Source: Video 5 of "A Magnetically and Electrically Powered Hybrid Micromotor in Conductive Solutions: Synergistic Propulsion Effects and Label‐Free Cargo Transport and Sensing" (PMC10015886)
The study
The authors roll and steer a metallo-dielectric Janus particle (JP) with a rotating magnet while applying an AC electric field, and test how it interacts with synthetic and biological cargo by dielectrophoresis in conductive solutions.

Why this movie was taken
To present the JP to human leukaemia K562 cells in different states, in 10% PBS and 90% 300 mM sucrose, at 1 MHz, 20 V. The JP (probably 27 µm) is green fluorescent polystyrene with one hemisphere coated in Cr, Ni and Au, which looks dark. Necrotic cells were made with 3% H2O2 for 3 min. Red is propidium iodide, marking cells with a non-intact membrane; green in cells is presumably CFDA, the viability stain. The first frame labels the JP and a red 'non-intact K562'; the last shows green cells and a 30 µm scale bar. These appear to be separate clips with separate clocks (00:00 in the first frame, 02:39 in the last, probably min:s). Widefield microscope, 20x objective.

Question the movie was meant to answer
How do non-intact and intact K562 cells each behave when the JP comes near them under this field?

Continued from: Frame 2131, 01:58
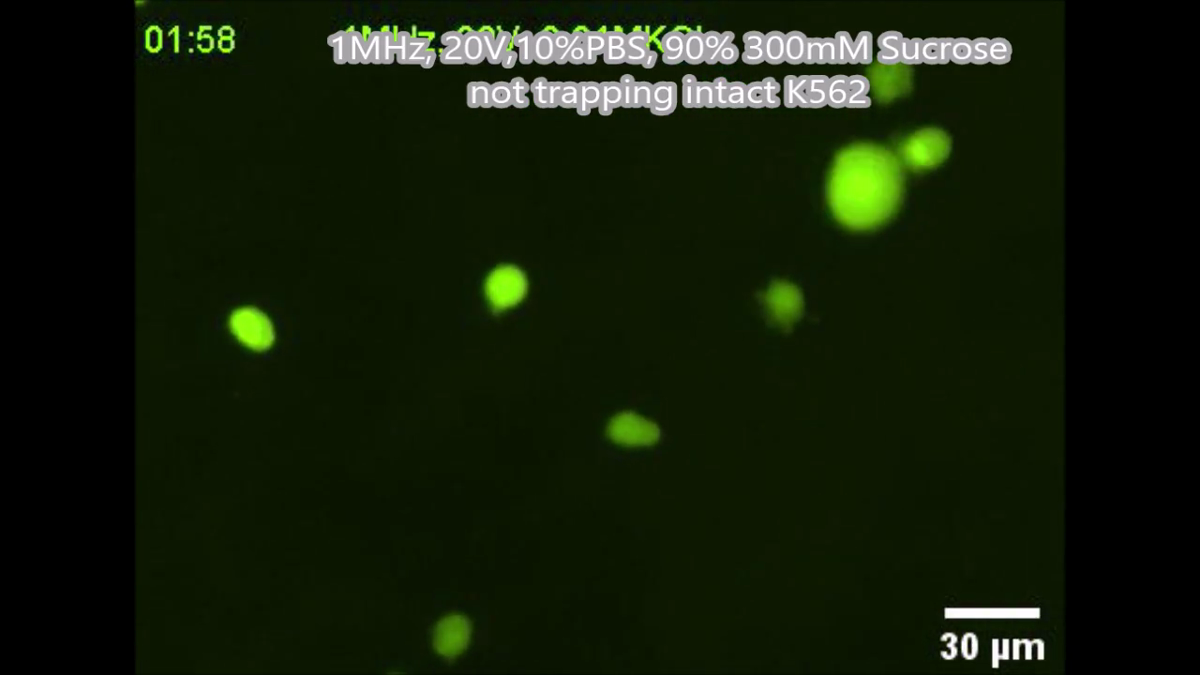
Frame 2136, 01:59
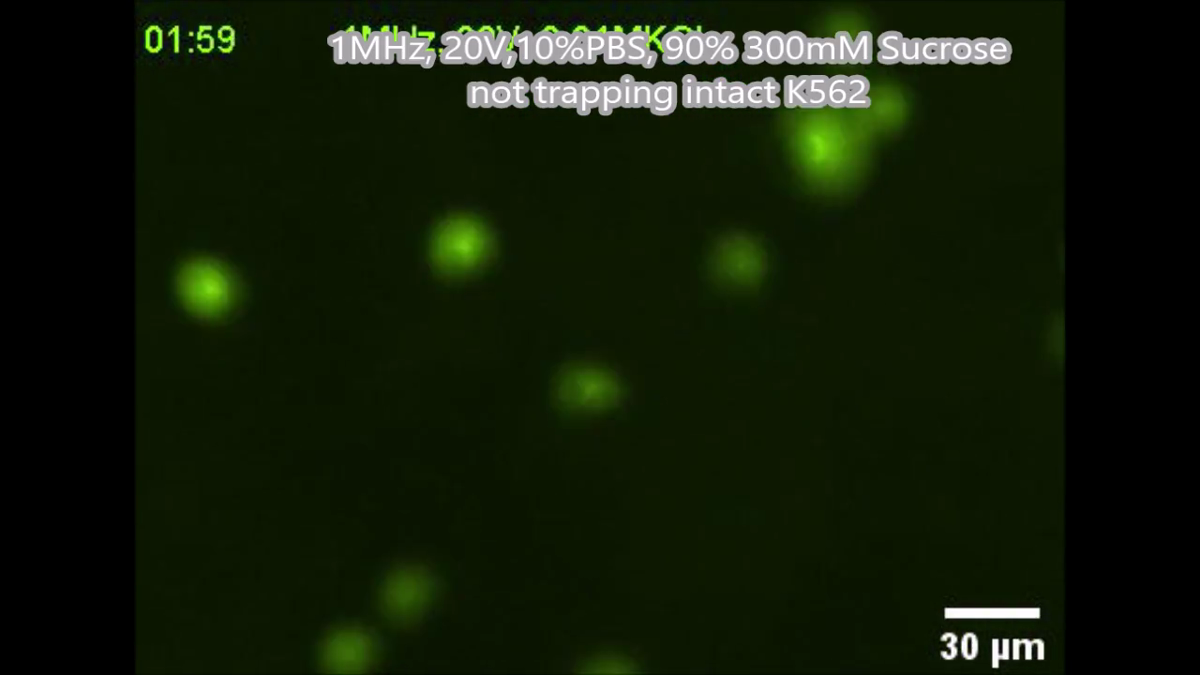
The intact K562 cells have not rearranged. All of them, including the round cell I took to be adhered, shift together by about 19 µm while keeping their spacing to within about 1 µm. Flow or dielectrophoresis from the JP would fade with distance, so a uniform shift that appears abruptly and coincides with loss of focus is almost certainly a stage and focus adjustment. The dimmer, wider CFDA signal is therefore out-of-focus light, not dye leaking through failing membranes, and the spiky cell's blebs are blurred out rather than retracted.

After subtracting the shared shift, the JP has moved at most 2–3 µm, close to the error set by the blur. The round cell remains about 22 µm from the JP centre, so it is neither pulled in nor pushed off measurably. A second without relative motion cannot distinguish weak dielectrophoresis from adhesion to the substrate, so whether this cell stays behind when the JP next rolls is the more useful test.

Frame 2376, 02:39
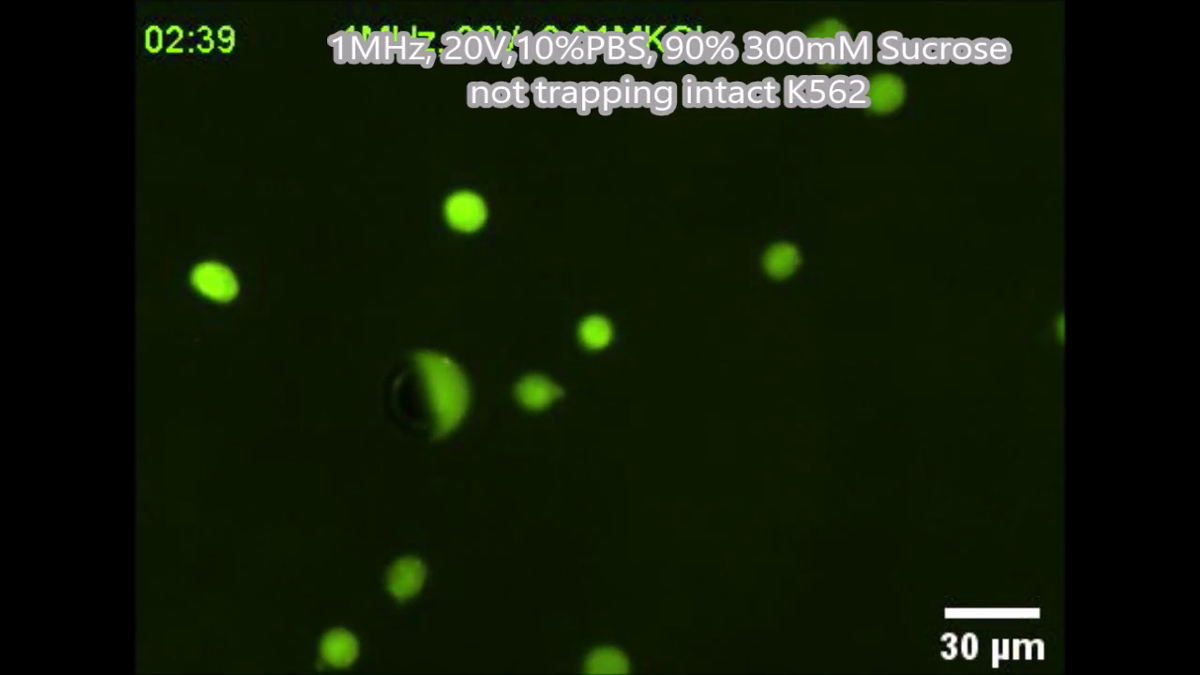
The intact K562 cells are carried and shed by the JP, but none stays at its metal side. As the JP travels roughly 220 µm along a bent path, the round cell does not move, so it was probably adhered to the substrate. The blurred cell that had circled the JP emerges on its polystyrene side by about 02:02, moves about 17 µm and is left behind.

The spiky cell leads at the metal side by 02:12, with no lasting contact. As the JP passes, it slips to the trailing flank, blurs, is hidden at 02:19 while the JP brightens, and reappears ahead on the polystyrene side by 02:21. It probably passed over or under the sphere, as the first cell did. When the JP turns back, the cell trails on the polystyrene side, now bearing a single tail, following about 15 µm as the JP advances 18 µm, and ends about 32 µm from the JP centre. The elongated cell, which has turned to look round, moves about 14 µm without evident contact. Flow probably dominates, though weak DEP remains possible.

The damaged cell, by contrast, stayed beside the metal through turns and reversals. That fits a weak-field trap for ion-depleted cells that intact, ion-rich cells do not share. CFDA signal is sharp again, confirming defocus rather than leakage.

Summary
The JP distorts an AC field, so a K562 cell's response should depend on whether its membrane still encloses an ion-rich interior. With the field on, a propidium iodide-positive cell joined the JP by 00:13, lagged and recentred in a sideways tow (00:17–00:20), and appeared in transmitted light as a granular body beside the metal half (00:22). It stayed there through a turn (00:55), a full stop (01:27–01:34) and reversals (01:42–02:07), its nuclear clump moving 20–26 µm from the JP centre. That compliance fits a negative-DEP pocket.

In the field-off recording the JP tumbled, and a damaged cell was pushed and circulated (00:04–00:36), then left about 55 µm behind by 00:39. In a third recording, CFDA-retaining intact cells were displaced or carried briefly. Two of them were apparently carried past the sphere from trailing to leading side (01:36–01:40, 01:53 and 02:19), as rolling flow would do; by 02:39 none stayed at the metal side. Intact, ion-rich cells should favour strong field, as live leukaemia cells of another line do at 300 kHz while dead ones respond weakly or not at all [PMC5713632], but I saw no clear attraction.

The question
Partly answered. The non-intact cell is held beside the metal half and towed while the field is on (00:13 to at least 02:00, when the field label vanishes), but a non-intact cell is lost without it (00:36–00:39). Intact cells are moved but not durably held there (00:50–02:39). The difference in retention is clear; its mechanism is not. The field-off JP rolled faster (about 20 against 4–5 µm/s), which may itself favour shedding. The field-on damaged cell was never released by switching the field off, so adhesion remains possible. The intact-cell JP tumbled until an underlying label appeared at 00:24 and then kept its boundary mostly upright, so its first seconds were probably field-free.

The study's other recordings help: an intact K562 cell is labelled as trapped and carried in full PBS at 1 MHz, 75 V, and cells there are left behind after the field is off; another is carried at 100 kHz in 20% PBS. Intact cells can therefore be held too, so retention probably follows how polarisable the cell is relative to the medium, not damage itself. Few cells were tested. The underlying label seems to read 0.01 M KCl, but the overlaid label and the video's title give 10% PBS with sucrose; the two salts should conduct similarly.

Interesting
1. Several intact cells bear lobes, spikes or tails (01:40, 02:39) while retaining CFDA signal, and similar shapes appear in the 20% PBS–sucrose recording, whereas most cells in full PBS look round. They may be blebbing in low-salt medium, or from electrical or early apoptotic stress; 300 mM sucrose should be near isotonic, so simple swelling is less likely. Protrusions: fairly sure; cause: unsure. Annexin V and caspase staining, with field-free and full-salt controls, would test this.

2. Puncta accompany a damaged cell's nucleus (00:04–00:30). They could be membrane-bound remnants that still retain CFDA product, meaning permeabilisation is uneven. Association: moderately sure; identity: low confidence. Organelle and membrane dyes, imaged during peroxide treatment, would show which compartments stay sealed.

3. One intact round cell barely moved near the JP and was left behind by 02:39, while others were carried. K562 cells normally grow in suspension, so it may have adhered, perhaps because low-ionic-strength medium or stress altered its surface. Adhesion: moderately sure; cause: a guess. Passivated glass and calibrated flow, with the field on and off, would separate adhesion from DEP.

